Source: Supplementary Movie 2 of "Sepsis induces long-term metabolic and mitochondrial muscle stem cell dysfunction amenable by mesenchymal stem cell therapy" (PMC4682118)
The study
The authors induce sepsis in mice by caecal ligature and puncture (CLP) and study satellite cells, the stem cells of skeletal muscle, in the animal and in culture.

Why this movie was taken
It is one of four time-lapses that combine cells from healthy or septic mice with serum from healthy or septic mice. Here satellite cells from a septic (CLP) Tg:Pax7nGFP mouse are grown in healthy mouse serum. The GFP reporter was used to isolate the cells by fluorescence-activated sorting; the movie itself is a single grey transmitted-light (phase/bright-field) panel with no fluorescent marker shown. Cells were plated overnight on Matrigel-coated glass before filming with a 10x objective at 37 °C and 5% CO2. The methods give one image every 30 min for up to 5 days; the printed clock runs from 0 to 3900 min (65 h). Scale bar 50 µm.

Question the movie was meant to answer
How do satellite cells taken from a septic mouse behave over time in healthy serum, in terms of movement, shape and division?

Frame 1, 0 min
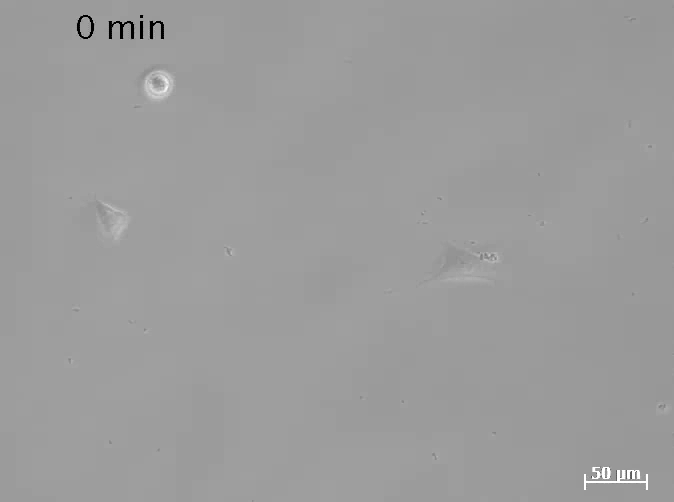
Satellite cells are the stem cells of skeletal muscle. In the animal they lie quiescent between the myofibre membrane and its basal lamina and express Pax7, the promoter that let these cells be sorted. Injury normally wakes them: they enter the cell cycle, migrate and multiply as myoblasts, and then either fuse into muscle or return to quiescence. Isolation and plating also trigger activation, and the first division is known to be slow, often taking more than a day, because the cell must rebuild its biosynthetic machinery and mitochondria. These cells come from a septic mouse but now sit in healthy serum, so the experiment asks whether any defect in movement or division stays with the cell or is relieved by a healthy environment.

At the start the culture is very sparse, with three cells far apart. Two have gripped the Matrigel through adhesions and spread: one is small and triangular, the other broad and thin, about 60 µm across, with a drawn-out tail and a concave edge that suggests actomyosin tension between anchored corners. Granular material at its margin may be debris or vesicles. The third cell is round and refractile, so it is poorly attached, preparing to divide or dying; one frame cannot tell which.

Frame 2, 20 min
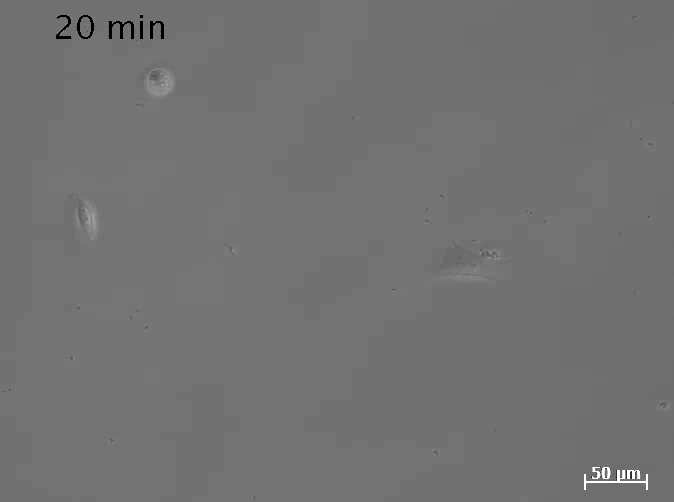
The small spread cell is already migrating, so its time in a septic animal has not abolished its ability to crawl. In 20 min it has shifted about 20 µm away from the broad cell, roughly its own width, and narrowed from a triangle to a compact spindle. A move this quick needs coordinated turnover: probably actin-driven protrusion and new integrin adhesions on one side, with myosin contraction and adhesion release pulling in the trailing corners. The faint fringe beside its upper end may be a thin lamella, but two frames cannot show whether the cell is moving persistently or just made one retraction-driven step.

The broad cell has kept its place and its concave, tensioned edge, so motility already differs between neighbours in the same serum. The round cell has neither spread nor divided; its weaker halo comes with a change in illumination and perhaps focus, so it is not evidence of flattening, and mitosis, poor attachment and death all remain possible.

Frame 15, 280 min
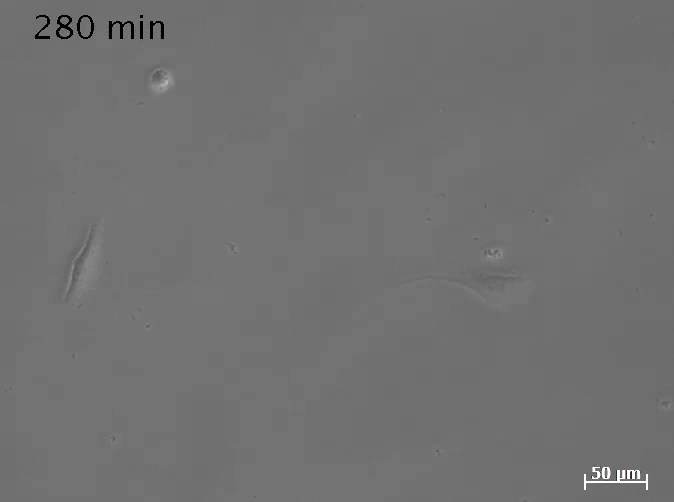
Both spread cells are now crawling, each with a broad front and a trailing tail. The small cell goes through a full mesenchymal cycle. It elongates, fans out at its lower end by 100 min, then draws its rear into a thin tether that is gone by 200 min, leaving a compact body with a concave rear edge. Probably actin polymerisation drives the front while myosin pulls until the rear integrin adhesions release. It then re-elongates to about 70 µm and opens a sheet along one flank with little further advance, so it seems to be choosing a new direction.

The broad cell, which I had contrasted as stationary, is just slower: it pulls out a long tail and pushes a fan-shaped lamella the other way. The granular clump stays behind, so it is debris lying outside the cell.

The round cell still has not divided or spread. Mitotic rounding usually lasts about an hour, so mitosis is now unlikely; its slight apparent shrinkage fits a poorly attached or dying cell, though focus could contribute.

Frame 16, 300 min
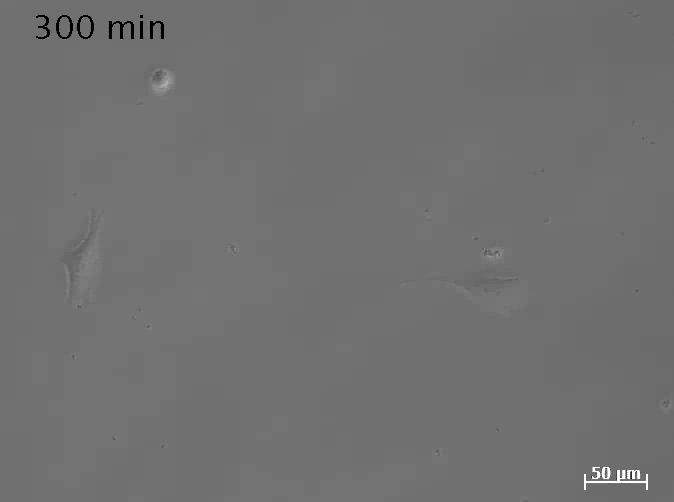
The small cell has not settled on a direction and is now protruding on both flanks. Its long edge opposite the sheet, nearly straight at 280 min, has pushed out a pointed corner about 15 µm long within 20 min, while the edge on either side stays roughly in place and now curves inward. This is therefore new outgrowth rather than retraction around an old anchor. Probably a local burst of actin assembly made the point and a new adhesion holds it, with contractile tension bowing the edges between anchored corners. The sheet on the other flank persists, so two fronts probably compete. That supports my guess about reorientation, though the cell body has barely moved.

The broad cell keeps its polarity: its tail is fainter and thinner but still reaches as far back, and its lamella has reshaped with no clear advance, so the rear has not let go. The round cell is unchanged, neither spreading nor dividing.

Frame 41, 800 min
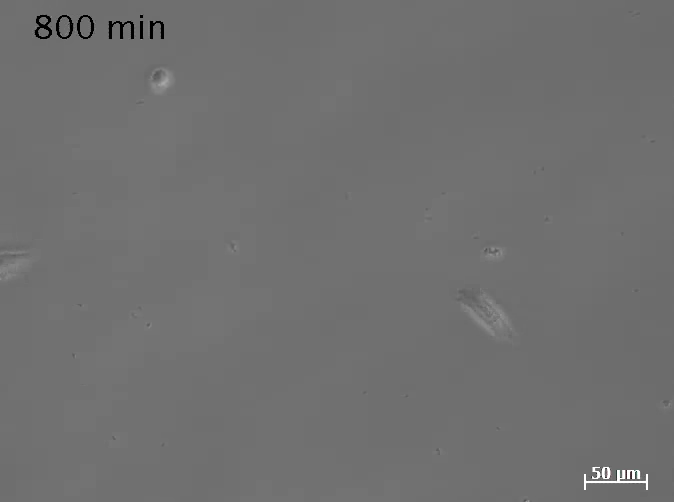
The small cell has resolved its competing fronts in favour of the newly made corner. By 380 min it has pulled in its ends and flank sheet and become compact, then it travels toward that side, covering roughly 60 µm by 560 min. One front probably captured most of the actin assembly while contraction dismantled the other. It then lingers at the field edge, partly backing into view by 720 min, so its migration is bursty rather than steadily directed.

The broad cell finally releases its tail between 380 and 560 min, but instead of advancing far it pivots. Its lamella swings round and narrows, leaving by 800 min a thicker, granular, oblong cell about 60 µm long, displaced only about 20 µm. Tail release evidently was not its only brake.

No division is visible after 13 h, which is still compatible with a slow first cycle; the small cell is now only partly seen. The round cell remains unspread, making mitosis untenable and loss of viability more likely.

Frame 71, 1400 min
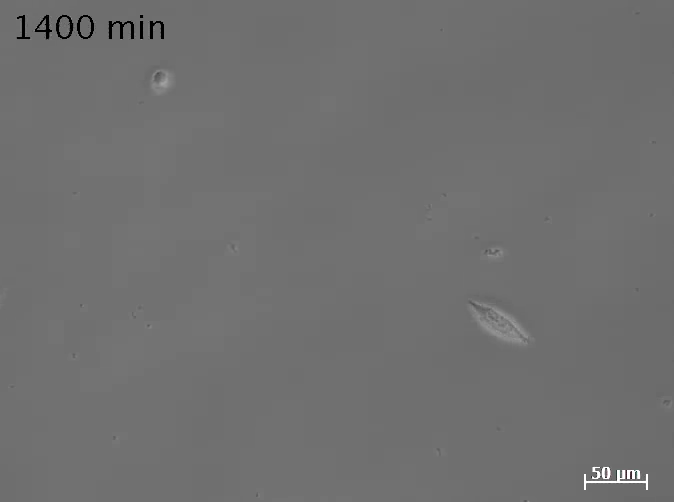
The broad cell has traded crawling for almost 10 h of reshaping in place, and it ends as a bipolar spindle. Its upper end alternates between blunt and tapered while the body creeps only about 10 µm. By 1400 min both ends are pointed, the cell is about 60 µm long, and its smooth, haloed margin shows it is thicker, with little lamella left. Its protrusive and contractile machinery is therefore still working, but probably neither end wins enough actin assembly and adhesion to drive net travel. A spindle is a normal shape for activated myoblasts, so this does not by itself show differentiation or a septic defect.

The small cell swings along the field edge and has almost entirely left by 1300 min, so its later fate cannot be judged here.

The broad cell has not divided after 23 h of filming plus overnight plating. This suggests a slow first cycle, but one cell without a control cannot tie that to sepsis. The round cell is unchanged, which further favours non-viability.

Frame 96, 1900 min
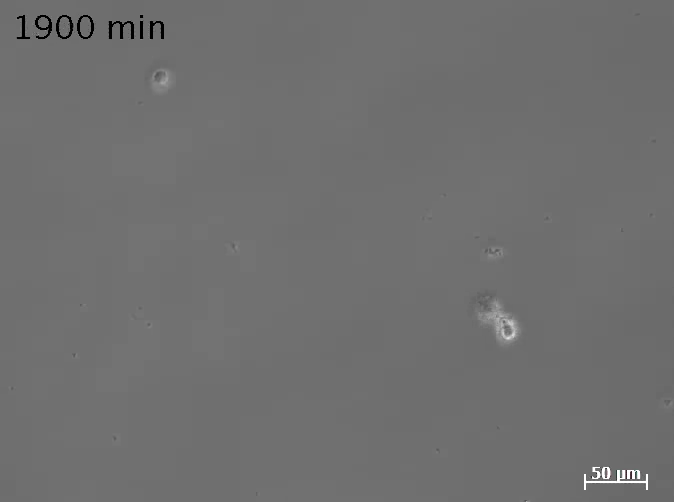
The broad cell ends its long stationary phase by rounding up and splitting into two bodies, most likely its first division, about 31 h into filming. Until 1800 min it stays a bipolar spindle about 55–70 µm long, creeping only slightly. By 1820 min it has drawn in both tips and become a compact, refractile oval, then a sphere through 1860 min, as mitotic cells do when they dismantle adhesions and stiffen the cortex. By 1880 min two touching bodies lie roughly along the old spindle axis, which fits the common rule that cells divide along their long axis. Rounding and separation within at most 80 min fit mitosis, and I would read the earlier lack of division as a slow first cycle, not a permanent block.

At 1900 min the bodies differ: one is compact and bright, the other diffuse and granular. The second daughter may be re-spreading sooner, but apoptotic blebbing or lysis could look similar. Two daughters that spread and move independently would settle it. The old round cell remains unchanged.

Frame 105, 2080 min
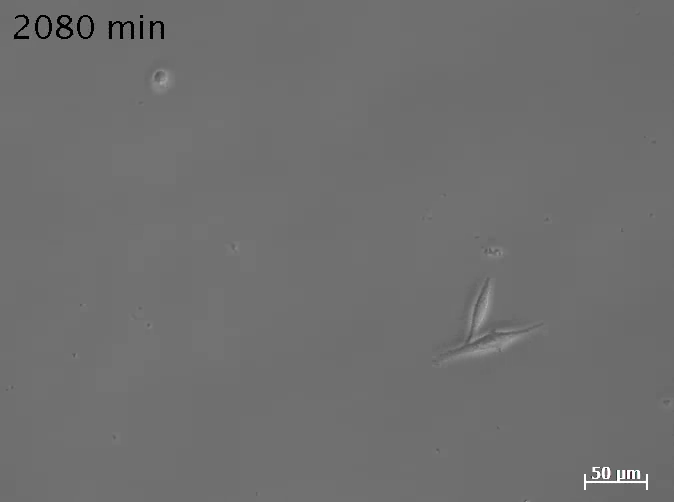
Both daughters are alive and have re-adhered, which confirms the first division and rules out the blebbing or lysis I had kept open. Within 20 min, by 1920 min, each flattens from a rounded body into an angular, spread cell. This probably reflects the mitotic cortex softening, integrin adhesions re-forming on the Matrigel and actin pushing out new lamellae. The daughter that was compact and bright at 1900 min becomes the larger spread cell, so the earlier difference was probably one of timing.

Polarising takes longer. The daughters draw their broad edges into two ends and are spindles by about 2000 min, then slowly lengthen to roughly 90 and 55 µm. They have turned to different axes and still touch near one end of the shorter cell, with little net travel. The contact could be residual adhesion or simple collision. Their unequal lengths may reflect spreading rather than volume, and without a fate marker they do not show asymmetric division.

The old round cell remains unchanged.

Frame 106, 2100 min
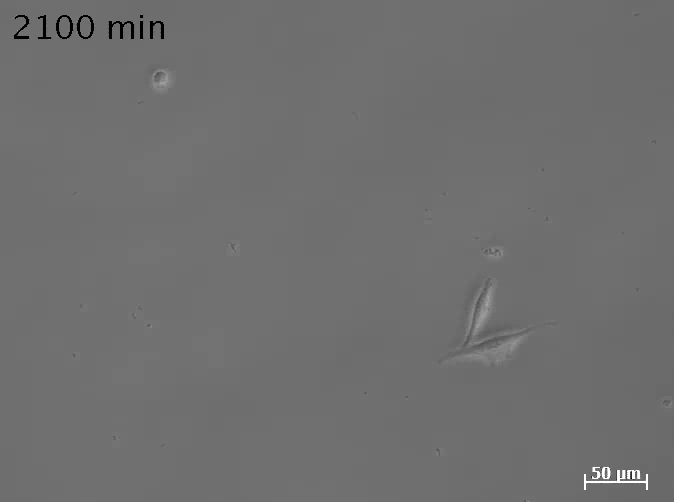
The longer daughter is breaking its spindle symmetry by opening a new protrusive front on its flank, more than three and a half hours after division. Within 20 min a thin, uneven sheet about 10 µm deep spreads from the middle of the cell, where there was only a small bump at 2080 min. Probably branched actin assembly is pushing out a lamella there. At the same time the tip farther from the sister's contact point extends about 10 µm as a fine process, while the opposite tip draws back about 5 µm, so the ends are being remodelled but the body has not yet moved.

The sheet opens on the side away from the sister. Contact inhibition of locomotion could bias it that way, but one protrusion could equally have arisen there by chance.

The shorter daughter stays a spindle in contact with its sister, its free tip slightly blunter. The old round cell is unchanged.

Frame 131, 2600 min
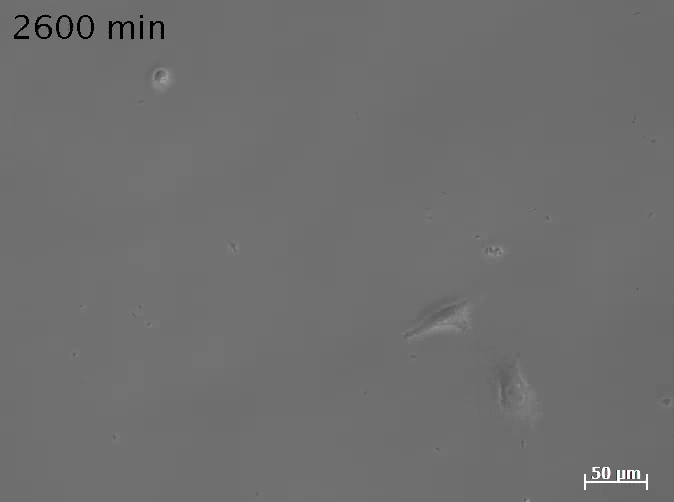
The two sisters have let go of each other and crawled apart, so their contact was temporary adhesion or a collision, not a lasting junction. The longer daughter's flank sheet was not yet a committed front: by 2180 min it had collapsed and the far tip had fanned out instead, before a flank sheet returned by 2260 min. The cell then pulls its thin tail out of the contact, probably by myosin contraction and integrin release, and is a compact triangle by 2360 min.

The shorter daughter meanwhile opens a lamella on its outer flank. The sisters still lie almost edge to edge at 2380 min, a clear gap separates them by 2400 min, and their centres move from about 30 to 85 µm apart. Each having protruded away from the other fits contact inhibition of locomotion, though random walks from a shared origin would also separate them.

By 2600 min the longer daughter is broad and thinly spread, while the shorter has turned and tapered. Neither has divided again about 12 h after the first division. The old round cell is unchanged.

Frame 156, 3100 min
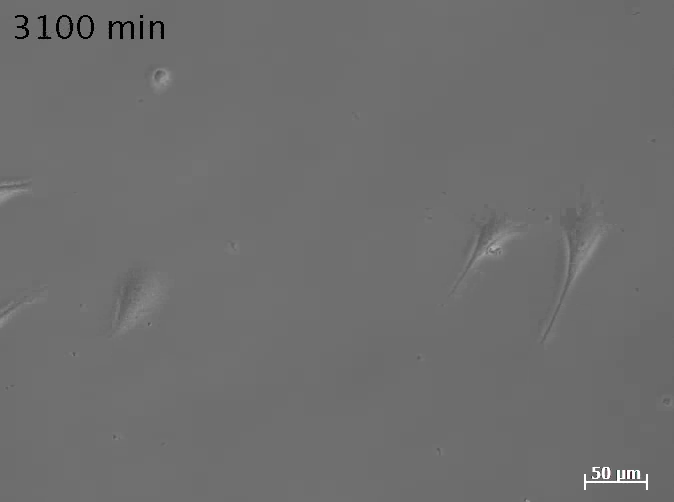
The two sisters now crawl persistently in nearly the same direction, a clear change from their earlier bursts. The longer daughter replaces its thin, many-sided spread with one dominant front and travels about 120 µm in 500 min, while its sister covers about 70 µm. The longer daughter's front splits into prongs by 2940 min, then merges into a broad fan. Its rear stays nearly fixed from 2840 to 3020 min, stretching into a thin tail, and partly releases by 3100 min. Rear detachment therefore probably paces travel. The sister slows at the debris clump: its tip stays there from about 2860 to 2980 min while its rear draws in, and then its front pushes past. The clump may hinder its leading edge, or the cell may simply have paused. Their parallel paths, still about 70 µm apart, argue against lasting mutual repulsion; a shared cue or chance could align them.

Neither sister has divided again about 20 h after the first division, which is slow for activated myoblasts, though one pair without a control cannot implicate sepsis. Three spread cells have entered from the opposite edge, so migration is not unique to this lineage; their parentage is unknown. The round cell is unchanged.

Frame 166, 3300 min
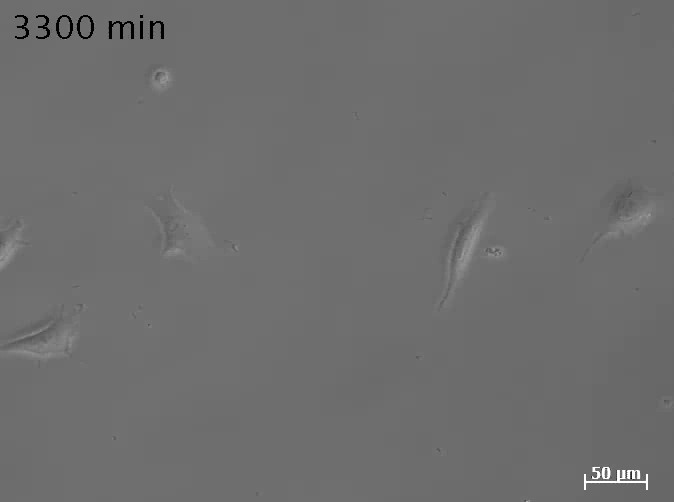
The longer daughter keeps crawling persistently while its sister stalls, so their parallel run was temporary and a lasting shared cue now looks less likely. The longer daughter's tail tip follows steadily, moving about 70 µm while the body moves about 50 µm, and the cell shortens to a rounded body with a short tail. This fits myosin contraction with progressive release of rear adhesions. The sister folds its pronged front into a spindle about 100 µm long and leaves the debris clump behind with little net travel. Their bodies are now about 130 µm apart.

The incoming cell nearest the sisters completes a clean stretch-and-release cycle: it draws out a thin tail by 3160 min, detaches by 3200 min, then spreads into a polygon about 65 µm from its start. Small remnants stay where its tail was, probably membrane torn off at firm adhesions. The lower incoming cell extends a thin tip, then broadens its front.

No division is visible, now about 23 h after the first. The round cell is unchanged.

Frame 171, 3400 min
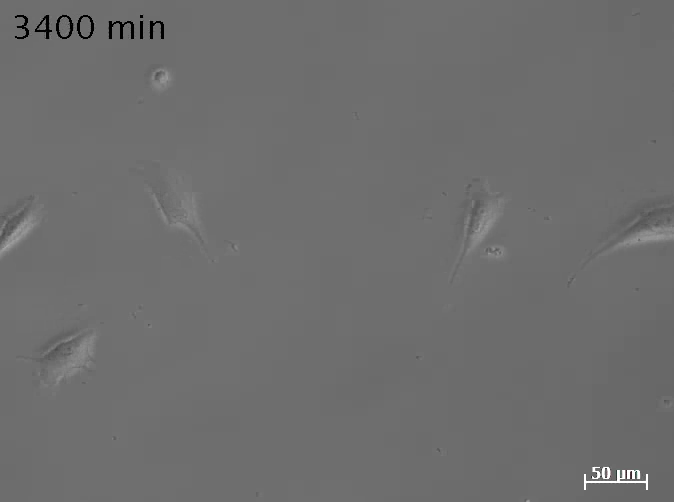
The longer daughter stops behaving like a simple crawler with a retracting tail and lengthens at both ends. While its front passes out of view, its rear tip holds until about 3360 min, then reaches back some 20 µm by 3380 min and ends in a small knob. A pulled tail would stay put or follow, so this is probably rear protrusion, perhaps actin-driven. The steady rear release of the last interval has therefore paused.

Its sister resumes motion: the tail tip draws in about 20 µm, and the slender front, leaning toward the longer daughter at 3360 min, becomes a broad, ragged lamella by 3400 min.

The incoming cell nearest the sisters turns from a polygon into a polarised cell, its broad lamella facing away from them and a thin tail pointing back. The lower one draws its tail thin, then releases it between 3380 and 3400 min and spreads, consistent with tension building until adhesions fail.

No division is visible about 25 h after the first; the round cell is unchanged.

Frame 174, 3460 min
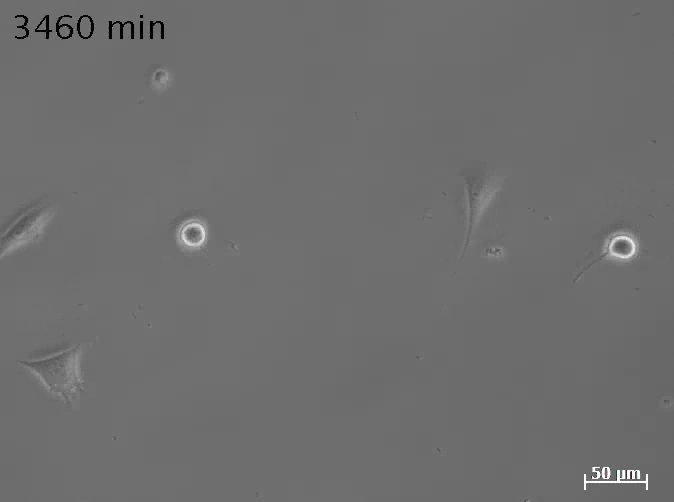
Two cells now round up almost together, most likely entering mitosis. The incoming cell nearest the sisters is still stretched at 3420 min, collapses its lamella by 3440 min, and is a smooth, refractile sphere about 20 µm wide by 3460 min. The longer daughter is still spread at 3440 min and rounds within the next 20 min, drawing its body back into view toward a thin tail whose tip stays nearly fixed. Probably adhesions are dismantling while cortical myosin tension and internal pressure round the cells; the remaining tail resembles a retraction fibre.

The smooth outlines show no blebbing, but detachment or early death remains possible until two bodies appear. If the longer daughter divides, its second cycle will have taken about 26 to 27 h, slow but not arrested.

Its sister remains spread, drawing in its tail about 25 µm, so the pair is not synchronous. The lower incoming cell settles into a tensioned triangle. The old round cell, unlike these two, has never spread.

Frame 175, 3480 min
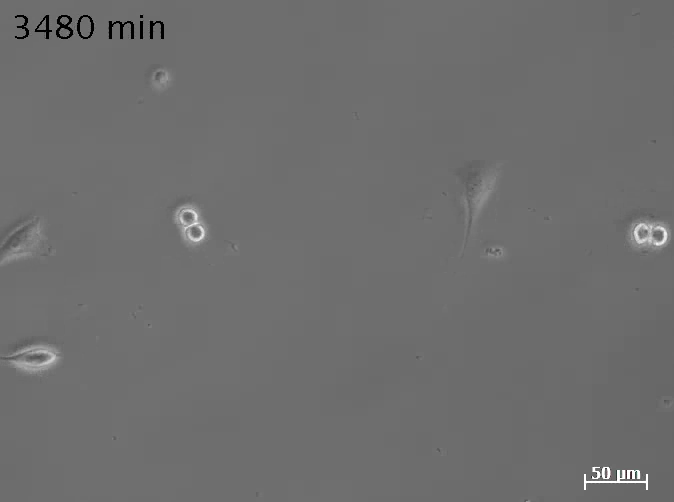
Both rounded cells have divided, confirming mitosis and ruling out the detachment or early death I had kept open. Each sphere is replaced within 20 min by two touching, refractile bodies of similar size, so probably an actomyosin ring has pinched each cell after chromosome segregation. Abscission usually takes longer, so a thin bridge may still join each pair.

The longer daughter was spread at 3440 min, so it went from rounding to two bodies in at most 40 min. Its cycle took about 26 to 27 h, so the slowness lies in interphase, not in mitosis. As it divided, its tail disappeared and the pair shifted about 20 µm the opposite way, probably pulled by remaining attachments there once the tail let go.

The lower incoming cell pulls in two of its corners and contracts into a thick, haloed lens with a thin process toward the field edge. This could be migration or early mitotic rounding. The sister stays spread and undivided; the old round cell is unchanged.

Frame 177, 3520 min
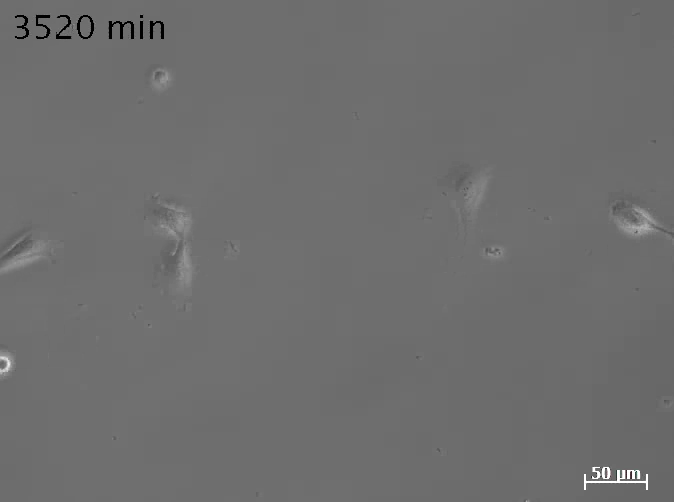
Both new daughter pairs are leaving mitosis and re-adhering, repeating the fast recovery seen after the first division. The incoming cell's two daughters flatten within 20 min, probably as cortical tension falls and integrin adhesions and actin protrusions rebuild. The lower one first sends a broad corner to the debris beside it, then abandons it by 3520 min and extends away from its sibling. Their centres have moved from about 15 to 40 µm apart, but a narrow waist still joins them, which could be a midbody bridge or simple contact.

The longer daughter's progeny are less synchronous: at 3500 min one is still a refractile sphere while its sibling is already spreading out of view; by 3520 min the sphere has flattened into a granular oval with a thin process toward its sibling.

The lower incoming cell has drawn toward its process and rounded up at the field edge, which favours mitosis over ordinary migration, though its small visible part could already be a daughter. The undivided sister stays spread, its tail fading, and the old round cell is unchanged.

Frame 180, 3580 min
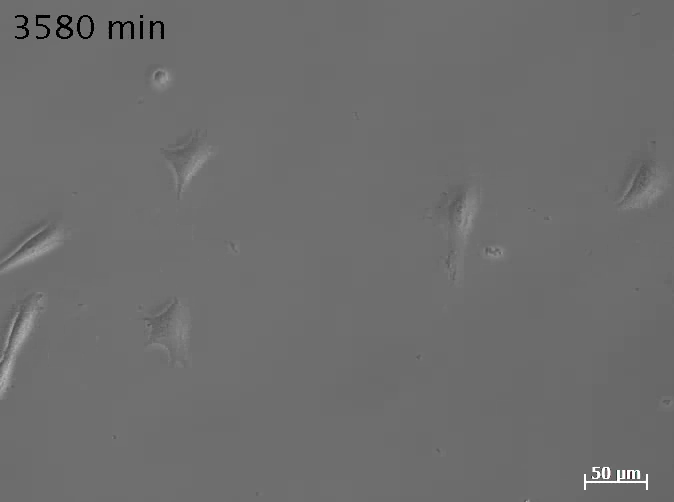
Both new pairs of siblings lose their visible links and become independent cells within about 80 min of first appearing as two bodies. The incoming cell's daughters pull apart, stretching their waist into a thread about 30 µm long at 3540 min. It is gone by 3560 min, when the process joining the longer daughter's progeny has also vanished. This shared timing fits abscission of midbody bridges, probably helped by opposed crawling, though a snapped retraction fibre would look similar. The incoming cell's daughters keep separating, their centres going from about 40 to 135 µm apart in an hour, so motility returns quickly after mitosis.

The lower incoming cell shows two refractile lobes at the field edge by 3540 min, then re-spreads into one or two end-to-end spindles. This favours a third division, but the edge cuts off confirmation.

The undivided sister shifts its body about 20 µm toward its fading tail and thickens that end, possibly reversing polarity. The old round cell is unchanged.

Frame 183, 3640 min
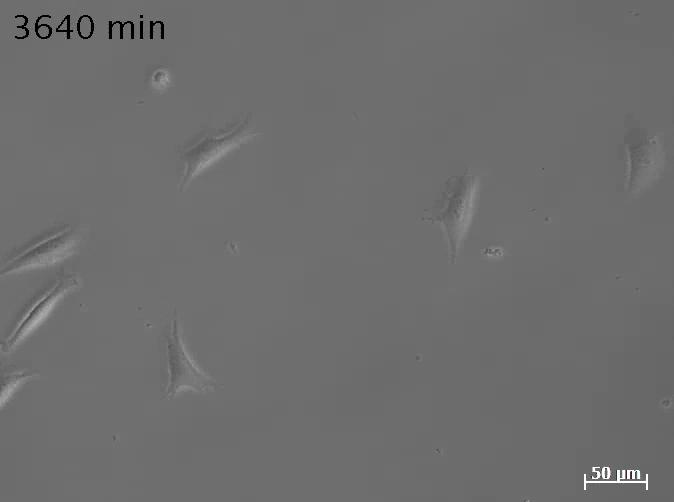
The third division is now confirmed, correcting the view that the field edge prevented this: the lower incoming cell's end-to-end spindle resolves by 3600 min into two bodies about 15 µm apart. The fully visible daughter lengthens from about 55 to 80 µm by 3640 min, while its sibling extends a pointed front back into view. Actin protrusion and new adhesions probably drive both.

The other incoming cell's daughters continue apart, from about 135 to 170 µm. The upper one keeps its rear tip nearly fixed and pushes the opposite end out about 35 µm. The lower one withdraws its debris-side corner by 3620 min, leaving a particle there, and forms a broad front with a thin tail, so each has replaced competing corners with one polarity axis.

The undivided sister tapers and draws in its lower end about 15 µm without its broad end advancing, which is compatible with reversal but not proof of it. The longer daughter's visible progeny spreads and flattens. The old round cell is unchanged.

